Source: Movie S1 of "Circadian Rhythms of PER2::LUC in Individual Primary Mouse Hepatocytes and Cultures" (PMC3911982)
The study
The authors isolate primary hepatocytes from adult mouse liver by two-step collagenase perfusion, culture them in a collagen gel sandwich, and use a PER2::LUC bioluminescent reporter to study their circadian rhythms and whether the cells influence each other's rhythms.

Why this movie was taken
It is part of the basic description of the culture, not of the rhythm recordings. It shows hepatocytes during the first 24 hours after isolation. By the general protocol, cells are seeded on a collagen gel in 35-mm dishes at 37°C, and the upper gel layer is added only after 48 hours. Single greyscale panel of transmitted light, apparently phase contrast; no fluorescent marker or bioluminescence is shown. The mouse genotype is not stated for this movie (the study uses C57Bl6/J-background mice). There are 149 frames; the frame interval is not stated (about 10 min if they evenly span 24 h). No printed clock or scale bar.

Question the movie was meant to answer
What do freshly isolated hepatocytes look like during their first day in culture, and what, if anything, changes in their shape and arrangement?

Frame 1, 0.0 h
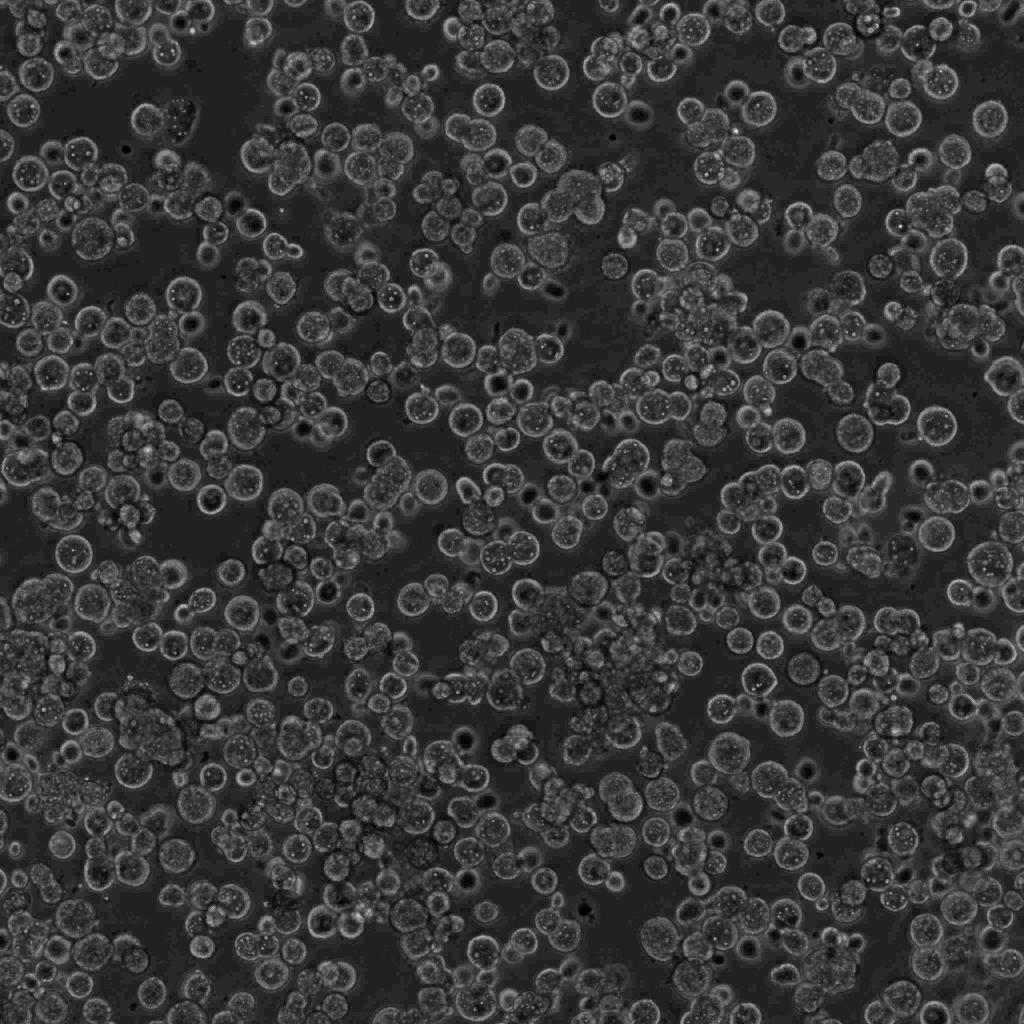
Hepatocytes in the intact liver are polygonal epithelial cells arranged in plates. Cadherin junctions and gap junctions join neighbours, tight junctions seal bile canaliculi between them, and integrins connect them to a sparse matrix. Collagenase perfusion destroys that matrix, and the calcium-free step usual in this procedure loosens the cadherin contacts, so the cells lose their neighbours and their polarity. The collagen gel gives integrins a new ligand. The movie asks whether, and how fast, the cells use it to attach, spread and rebuild an epithelium, the tissue in which the study then follows the PER2 clock.

At this moment the hepatocytes are suspended-type cells resting on the gel: nearly all are spheres with smooth, refractile edges, as expected when cortical tension goes unopposed by adhesion, and I see no clear spread lamellae. Their diameters vary widely, consistent with the mixed ploidy of adult mouse liver. Bright intracellular granules are probably lipid droplets or other vesicles. Many cells already touch in chains or heaped clusters, which could be incompletely dissociated tissue or cells that settled together; contact alone does not show junctions. The smallest round bodies may be non-parenchymal cells, blood cells or shed blebs, and some darker, granular cells may be damaged, but viability cannot be judged here.

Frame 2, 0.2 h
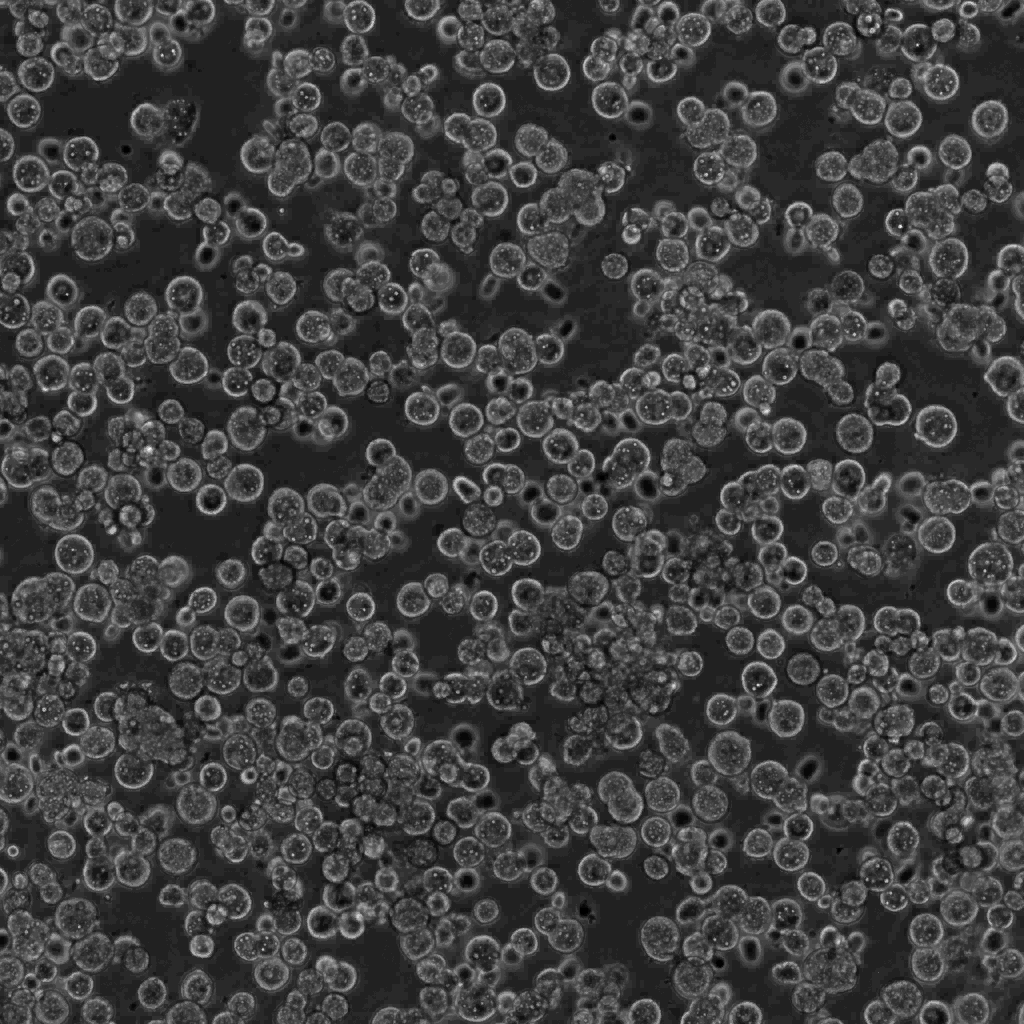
The hepatocytes are still in the earliest phase of contact with the gel, before spreading. Over these roughly ten minutes most keep their round outline, their neighbours and their position, and I see no clear lamellae. Staying in place fits early integrin binding to collagen, but settled cells in still medium would also stay put, so firm attachment is not yet shown. In other adherent cells, first integrin bonds form within minutes, while flattening takes longer because actin protrusion has to overcome cortical tension.

The clearest changes are in scattered small refractile bodies, which slide or turn against the hepatocytes they touch, some beside single cells at the edge of open gel and some within clusters. The large central heap hardly changes. The moving bodies probably have little or no hold on the gel and are settling or drifting. Chains and pairs persist with their contours still distinct, so there is no evidence yet of compaction by cadherin junctions.

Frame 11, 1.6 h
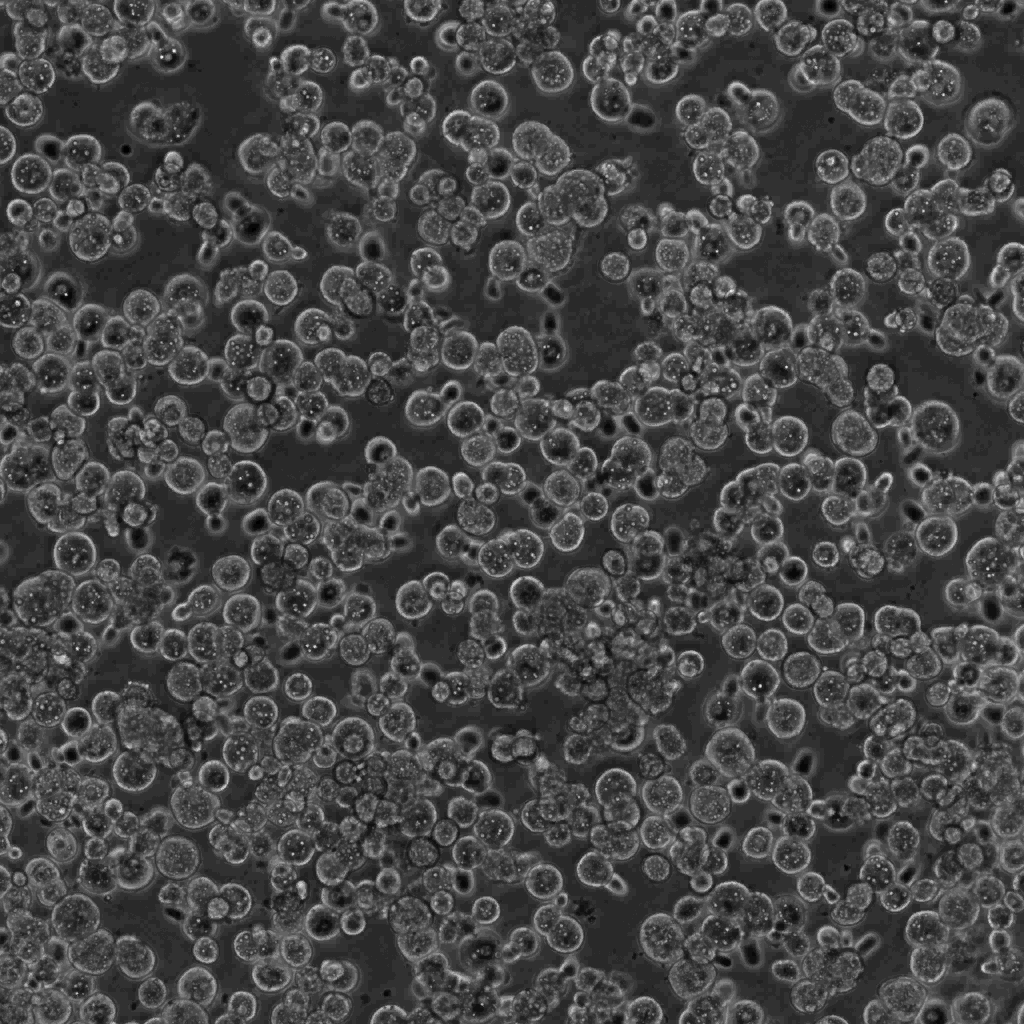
The hepatocytes have begun to widen on the collagen, although most still look round. Outlines that can be followed are typically about 12% wider than at the start, and one large isolated cell is about a quarter wider with a softening rim. Some cells have not widened at all, so focus alone cannot explain it. The growth fits integrin bonds slowly pulling a tense cortex flat, but water uptake after isolation could contribute, because most rims stay refractile and I see no clear lamellae. It is slow: spreading fibroblasts can more than double their area in ten minutes (PMC6310885). Bare gel between the cells shrinks by roughly a third, while most cells move less than a tenth of their diameter. That makes attachment more likely without proving it.

Some pairs and small clusters share broader contacts and a smoother common outline. With calcium restored, E-cadherin binding and actomyosin tension could widen such contacts against each cell's own cortical tension. This is the first hint of compaction, but it is local: most chains still show separate, rounded contours, and the large heaps remain lumpy. Small round or oval bodies keep shifting between and on top of the hepatocytes, probably loosely attached cells, blebs or blood cells.

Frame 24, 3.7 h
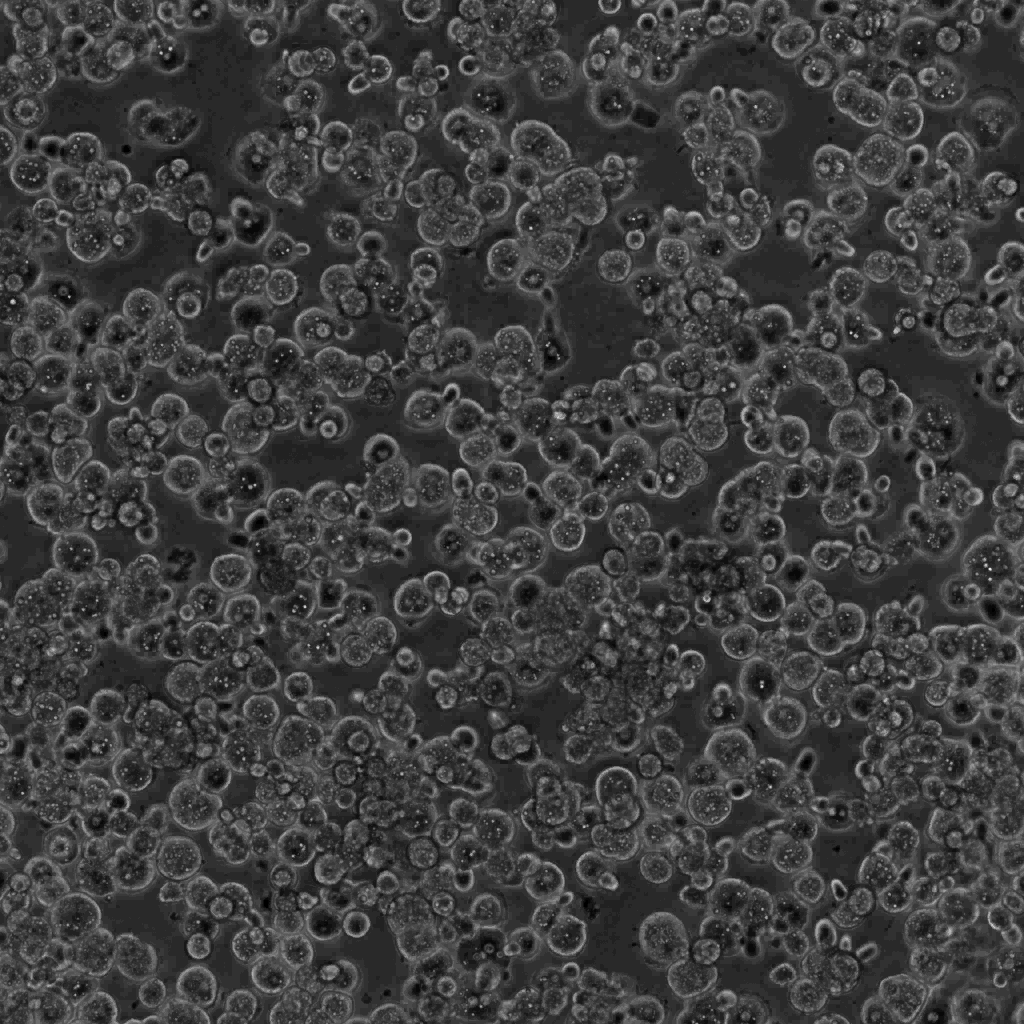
Hepatocytes facing open gel are now flattening onto the collagen, while many crowded ones remain rounded. Among cells whose rim can still be followed, those beside open gel are typically about a quarter wider than at the start, whereas crowded ones have hardly widened. Swelling alone would not favour cells with free gel beside them, so this points to integrin adhesions anchoring actin protrusion. The large isolated cell continues its earlier widening to about 1.4 times its first diameter, losing its refractile rim and gaining a blurred margin, and a few small dark cells turn from oval to angular with short points. The whole field dims slightly, but these cells change more than their neighbours. Membrane failure in a dying cell could also erase the rim, so further outward growth is the test for any single cell. Taken together, this is the clearest sign so far of firm attachment.

Cells in contact take the other route: several chains and clusters draw closer, with smoother shared outlines and less distinct boundaries. This strengthens the case for compaction, probably by cadherin adhesion and actomyosin tension, though junctions are not visible. Large heaps stay lumpy, and small round bodies still move over the hepatocytes, so those remain loosely held.

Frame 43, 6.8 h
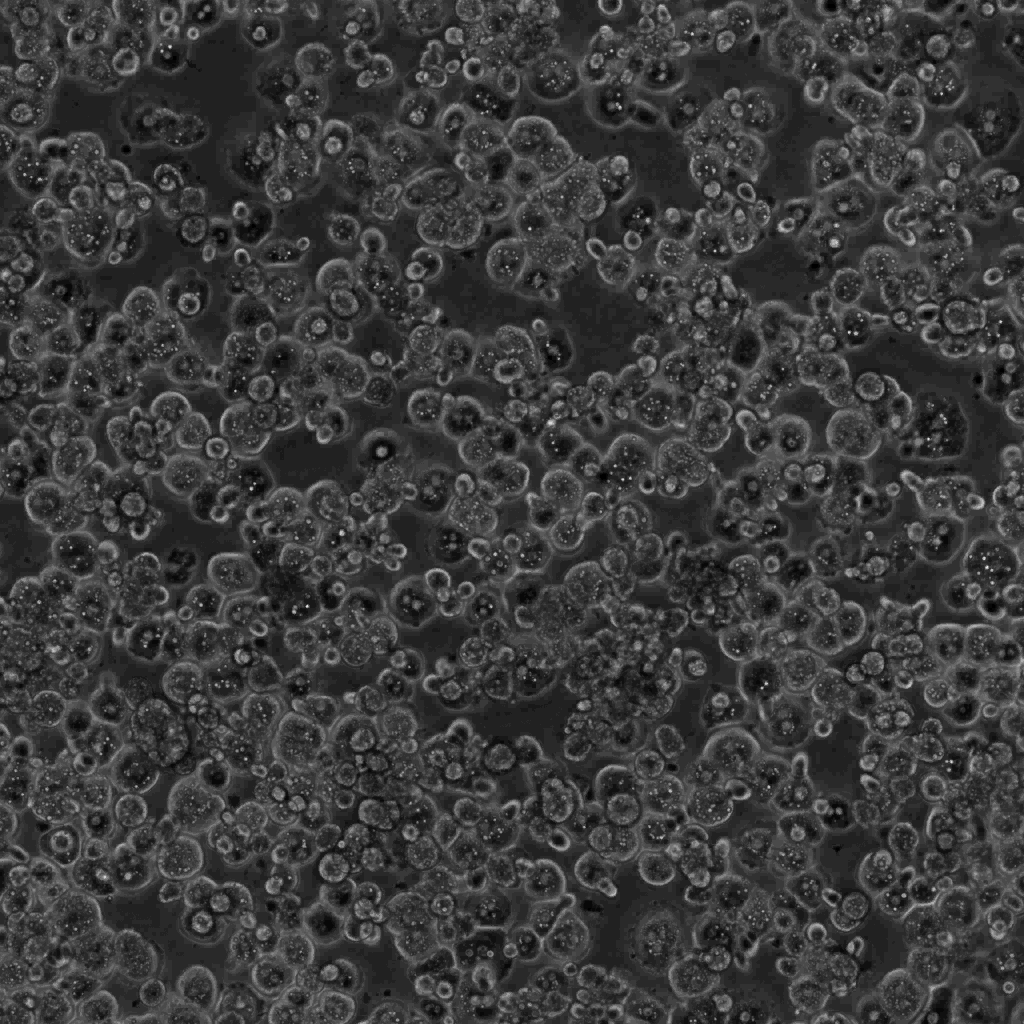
A subset of hepatocytes is now truly spreading on the collagen. The clearest is a large, isolated granular cell beside an open gap: its blurred disc gains a defined edge by about 5 h, then becomes a broad, angular, low-contrast footprint. This continued outward growth favours integrin-anchored actin protrusion over the membrane failure I considered earlier, at least for this cell. A few other isolated cells widen similarly, but many hepatocytes stay round and refractile, so spreading is asynchronous, perhaps because recovery from isolation and access to gel differ. Across the field, bare gel shrinks by another fifth to a quarter.

Clustered cells keep compacting. More groups share scalloped outlines with flattened contacts, and a few edges become straight and taut, suggesting tension carried across neighbours. A gap that was already present beside the central heap widens by about a third as the cells around it draw apart, against the general trend, probably because they are pulled into their own clusters. Cadherin adhesion with actomyosin contraction would explain this, though neither junctions nor bile canaliculi are identifiable. Small refractile bodies still shift on top, so they remain weakly attached.

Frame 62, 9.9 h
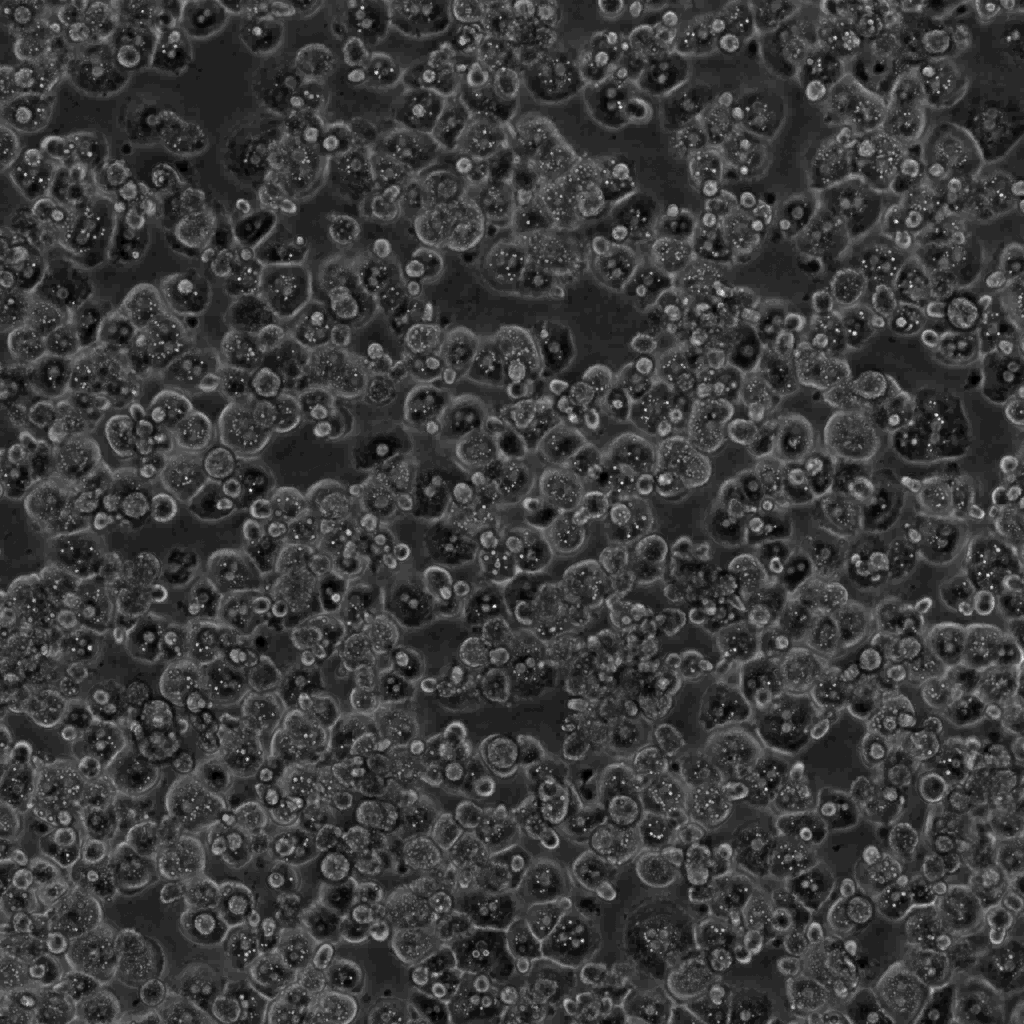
Spreading has moved from isolated cells to the clusters, and the hepatocytes are beginning to form flat epithelial islands. Beside the large upper-central gap, a group of separately rounded cells merges into one low island with a long, straight free edge by about 9 h. Shared contours like this suggest that integrin-based spreading and cadherin-linked actomyosin now work together, pulling margins taut while contacts widen. Elsewhere more hepatocytes turn polygonal and lose their bright rims, and a dark cell at the edge of another gap goes from round to angular. The large cell that spread earlier keeps its broad footprint, so its attachment is stable.

Some neighbours now meet along straight, bright boundaries. These could be early junctional zones, but bile canaliculi cannot be identified.

Small round bodies stand out more, probably partly because the cells beneath are flattening. A larger rounded body near the left-central gap, about as wide as a freshly settled hepatocyte, swells steadily from about 7.3 h through 9.9 h, gaining roughly a quarter in width while its bright ring turns pale and grainy. That suggests failing volume control, and its size makes a dying rounded cell more likely than a bleb. Many hepatocytes and heaps remain rounded, so recovery is still uneven.

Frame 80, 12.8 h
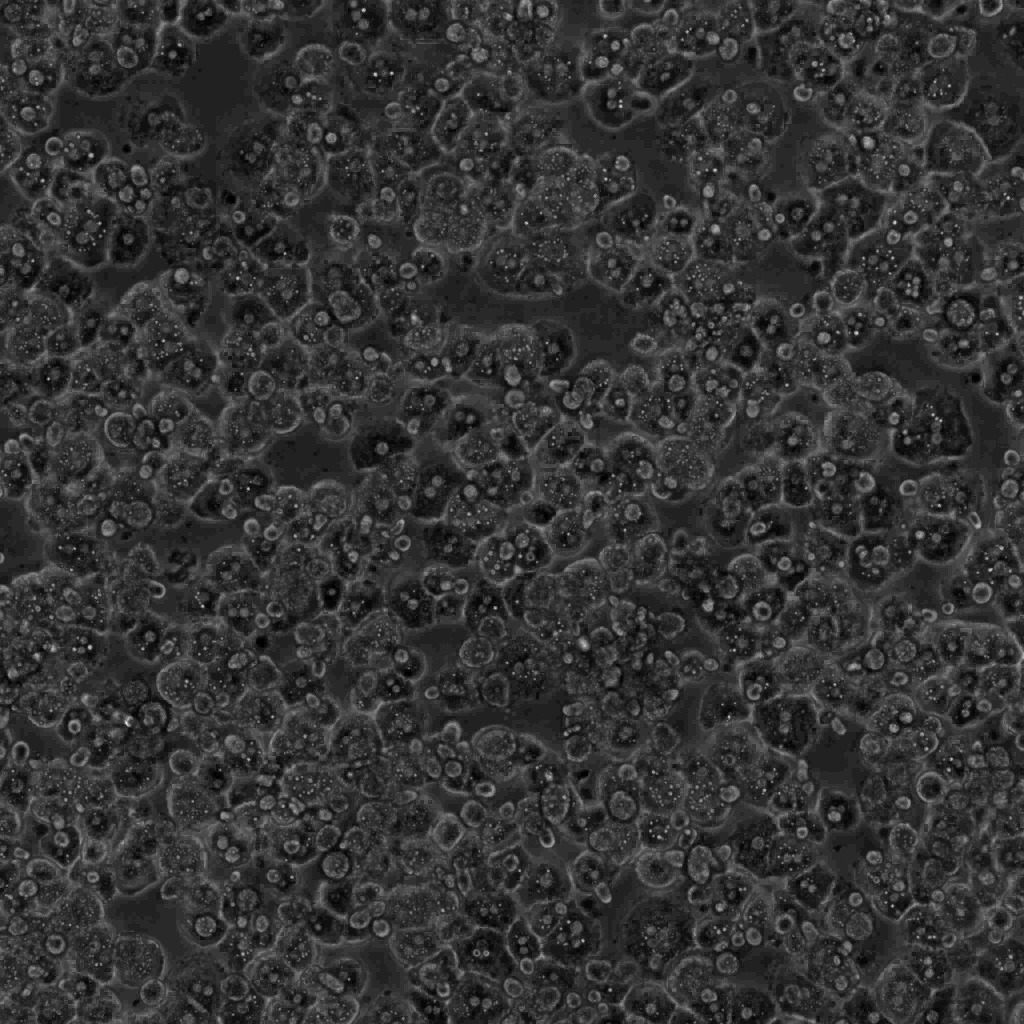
The hepatocytes are shifting from separate rounded cells to a cobblestone-like epithelium, with neighbours now shaping each other's outlines. In the cluster below the large spread cell, rounded cells flatten against one another and by about 11.4 h meet along straight, bright borders that persist. Straight shared borders suggest that adhesion and cortical tension are balanced across the contact, probably through cadherin and actomyosin, though junctions and canaliculi still cannot be identified. Many other hepatocytes lose their refractile rims; the late dimming of the whole field exaggerates this, but not the polygonal shapes.

The large spread cell keeps its footprint, and the dark cell beside the left-central gap widens along its edge. The larger gaps remain open but keep shrinking, and bare gel falls by roughly another fifth while cells stay near their positions, so it is being covered by flattening rather than migration.

Two swollen, hepatocyte-sized rounded bodies burst. The one that was swelling beside the left-central gap collapses by 10.9 h, and another, left of the large spread cell, rounds into a pale ring and collapses within about ten minutes near 11.6 h. Each leaves a faint ghost in place, which favours lysis of a dying cell over detachment. The central heap stays lumpy, so its upper cells probably still lack access to collagen.

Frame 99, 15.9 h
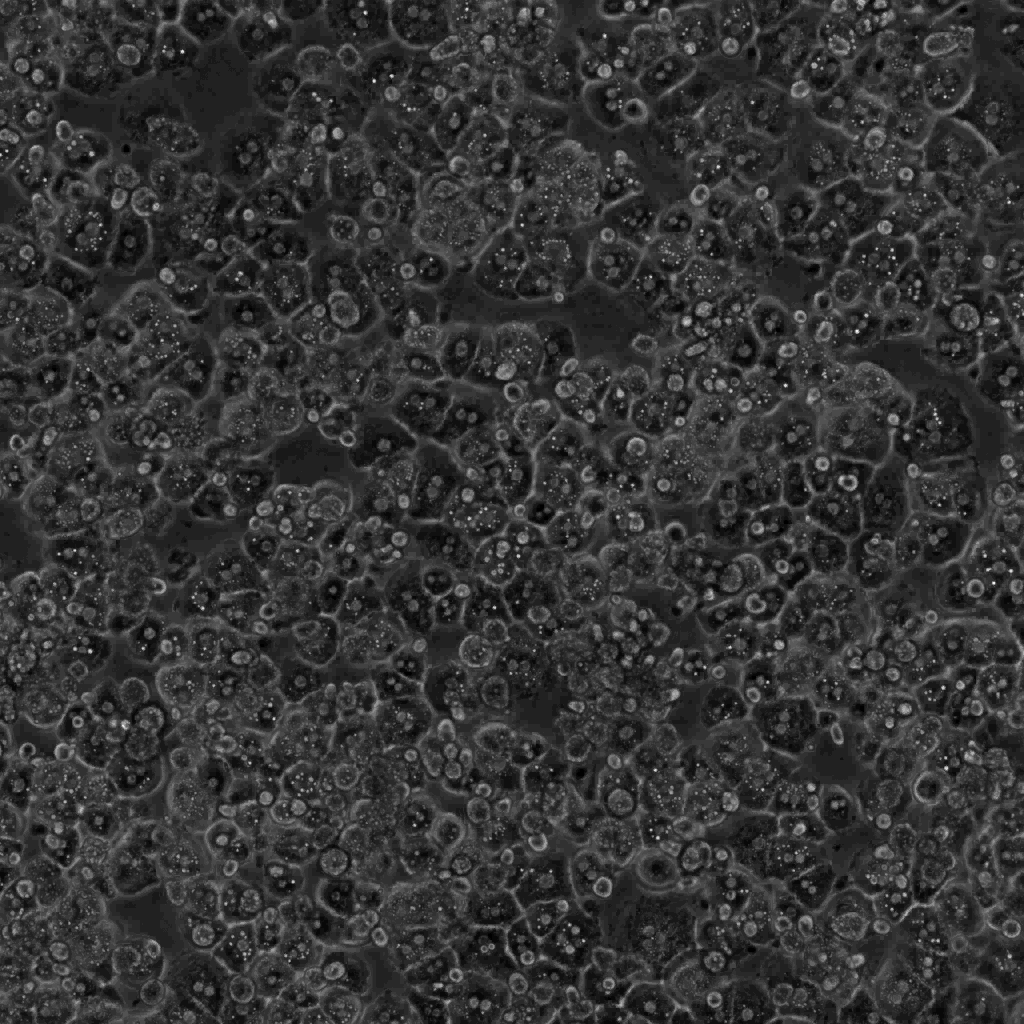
The hepatocytes are joining into continuous sheets, and the islands now take in cells that had spread alone. The large spread cell, earlier separated from the cluster below it, now meets that cluster along a straight border, while its outer margin still faces open gel. Beside the left-central gap, the dark cell likewise shares angular borders with its neighbours. Straight edges meeting at three-way corners are now common and persist despite brightness flicker, supporting balanced tension across adhesive contacts, probably cadherin-based. Some bright seams could include early canaliculi, but no lumen can be identified.

The low island under the upper-central gap now shows internal borders, so its cells remained individual rather than fusing. Flattening also exposes round, nucleus-like discs, some paired, consistent with binucleate hepatocytes.

The largest gaps remain open, but bare gel shrinks by nearly a third while the cells hardly move, so the sheet is still extending by local spreading. Above the central heap, a small dark-centred body lodged against a hepatocyte shifts at about 13.9 h and shows as a bright ring, which then keeps its size to 15.9 h; it probably came loose rather than swelled. The heap itself stays lumpy.

